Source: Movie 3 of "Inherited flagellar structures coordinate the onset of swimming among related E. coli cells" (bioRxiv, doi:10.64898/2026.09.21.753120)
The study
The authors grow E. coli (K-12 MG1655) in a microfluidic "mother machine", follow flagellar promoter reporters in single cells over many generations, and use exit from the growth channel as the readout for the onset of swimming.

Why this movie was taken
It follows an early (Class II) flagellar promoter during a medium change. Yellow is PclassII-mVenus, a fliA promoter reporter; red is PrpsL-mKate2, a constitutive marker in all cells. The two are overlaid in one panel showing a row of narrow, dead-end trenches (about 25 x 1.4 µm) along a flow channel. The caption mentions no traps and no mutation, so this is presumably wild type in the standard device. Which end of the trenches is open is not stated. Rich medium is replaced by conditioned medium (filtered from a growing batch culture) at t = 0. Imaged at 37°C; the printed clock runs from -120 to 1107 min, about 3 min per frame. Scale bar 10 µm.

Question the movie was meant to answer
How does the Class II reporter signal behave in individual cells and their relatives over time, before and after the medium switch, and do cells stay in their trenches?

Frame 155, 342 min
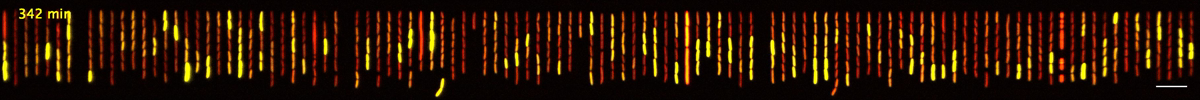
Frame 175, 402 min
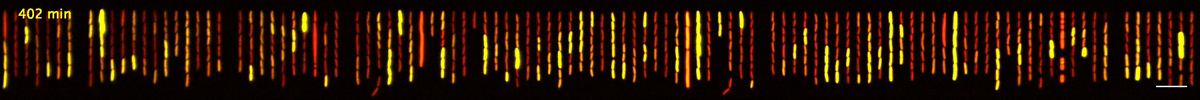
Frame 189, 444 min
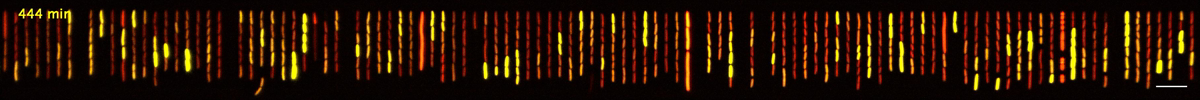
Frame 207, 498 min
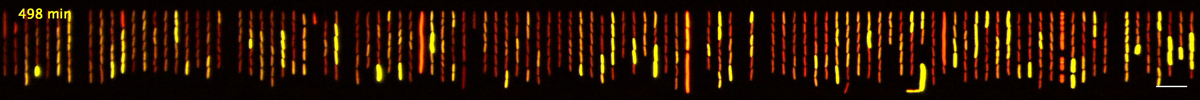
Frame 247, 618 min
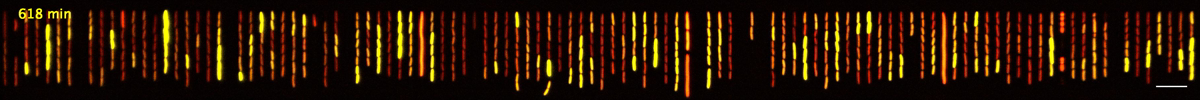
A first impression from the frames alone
Class II-high cells leave the dead end, return, and only then exit. In several trenches bright cells or files shift outward, are back at the dead end within 3-15 min, and then are wholly or partly lost. Growth pushes only outward, so an inward move needs another force. Swimming with reversals is the simplest reading (inference). It would mean the first motile act is exploring inside the trench, with a delay of minutes between motility and exit. With one image per 3 min, jostling by flow or pressure cannot be excluded.

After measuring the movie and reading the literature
Bacteria swim back and forth before leaving
In a few one-cell-wide dead-end channels, E. coli strongly expressing early flagellar genes move away from the closed end and come back, sometimes minutes before leaving, which the authors already report as swimming back and forth before exit.

Three limits first. No paralysed strain, smooth swimmer or bead can be tested here; the movie has no marker of finished flagella; and one image per 3 min gives neither speed nor reversal rate.

Growth in a dead-end channel pushes cells only outward, so a cell that comes back needs another force. Such returns are real. The lone bright cell of trench 80 sat at 18, 7, 27, 26, 3 and 2 px over six frames and then was gone. Trench 60 made three excursions, the largest about 8 um. Trench 83 moved out by 40 px, losing cells, and one cell was then at the dead end. Trenches 7 and 98 returned before emptying. Trench 107 simply emptied.

Among 23 lifts of at least 8 px, neighbours were still in all, none shared a frame and none came before the medium switch. The trench held a very bright cell in 65%, against 32% for random trenches of the same frames (p<=0.0008). That excludes stage motion and device-wide flow. Class III-on cells in Movie 2 do the same in at least two trenches.

Several counts go against a simple reading. Of 14 lifts that returned, a bright cell was at the dead end in 5, a dim cell with a bright one elsewhere in 6, and no bright cell was present in 3. In two of those last three a cell hung in the flow at the mouth, so recoil after local pulling is likely. A dim filament also moved back about 12 px before it was lost. Of ten bright trenches that emptied, only three or four showed an earlier return. So 'explore first, exit later' happens but is not the rule.

Swimming with reversals is the best explanation of the bright-led excursions (about 85%), by inference from this movie and from the paper's statement that its flagellin-less strain showed no such movement. The lone cell was near rest at each snapshot, which fits bursts or pauses but settles nothing.

The paper already reports the finding: motile cells were 'directly observed swimming back and forth within the channel before exiting', citing Movies 1-3 and Figure S2A. Figures 1-3, S1, S2 and S4-S8 do not plot the excursions or the delay to exit. Backing out of a jam is known in E. coli (PMC7326100). What remains is a small caution: dim dead-end cells can be lifted and returned without any sign that they swim, by swimmers or by local flow, which this movie cannot tell apart.

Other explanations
1) Flow or pressure acting on a single trench, for instance a cell at the mouth being pulled off by the flow and the file recoiling. Likely (about 70%) for the dim returns in trenches 68 (frame 69) and 42 (frame 196), where a bent cell hangs in the flow at the mouth, and for the dim filament in trench 22. About 8% as the cause of the bright-led returns: a lone cell with several reversals (trench 80) has no mouth cell to recoil from.
2) Stage or device-wide flow disturbance: under 3%; 23 of 23 lifts have still neighbours and none share a frame.
3) Passive carriage of dim cells by swimmers in the same trench: about 60% for some of the 6 events. For: trenches 11 and 48 lift with bright cells below them; in 27 (195) and 42 (332) the lift comes as the bright cells vanish. Against: the mouth-flow rival fits some of them too.
4) Threshold artefact: explains many small lifts at the first threshold, not the 23 drawn in a check.
5) Different cells entering from the main channel: about 4%; the largest doubt is trench 83, where the returned cell is not followed frame by frame.

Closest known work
Source preprint (opened): same observation, same interpretation, same movie; excursions not counted or timed. Nearest other paper opened: PMC7326100, jammed E. coli escape by backing up, also without motor switching; same behaviour but in swarms and thin layers, every few seconds, without gene expression. PMC7214458 (opened with a term search that found no match; abstract): E. coli swim along the axis of narrow channels; no dead ends or onset of motility in the part seen. PMC7522084 (abstract only): forward-and-backward swimming in another K-12 strain. PMC13078776 (abstract only): chemotaxis in microfluidic lanes. What is left as new: only the counts, and dim dead-end cells being lifted and returned.

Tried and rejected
First threshold (35) gave 151 events, mostly dim cells in rich medium; lowered to 18-28 with a lit cell required beforehand. By top-cell brightness, returning lifts of 8 px or more were mostly in dim-topped files: 3 in bright-topped against 12 in dim-topped files, although the rate of all lifts was higher in bright ones, 2.83 against 0.38 per 1000 trench-frames (threshold 22). In Movie 2 the automatic count was likewise mostly in dim files (31 of 33 lifts), probably threshold noise, so Movie 2 rests on kymographs. Phase correlation mostly followed growth, not drift. Two-colour offset: no motion in the lone cell; one dim red-only smear in trench 7 at frame 144. First report wrongly dismissed trench 83; corrected by a check. Two runs failed.

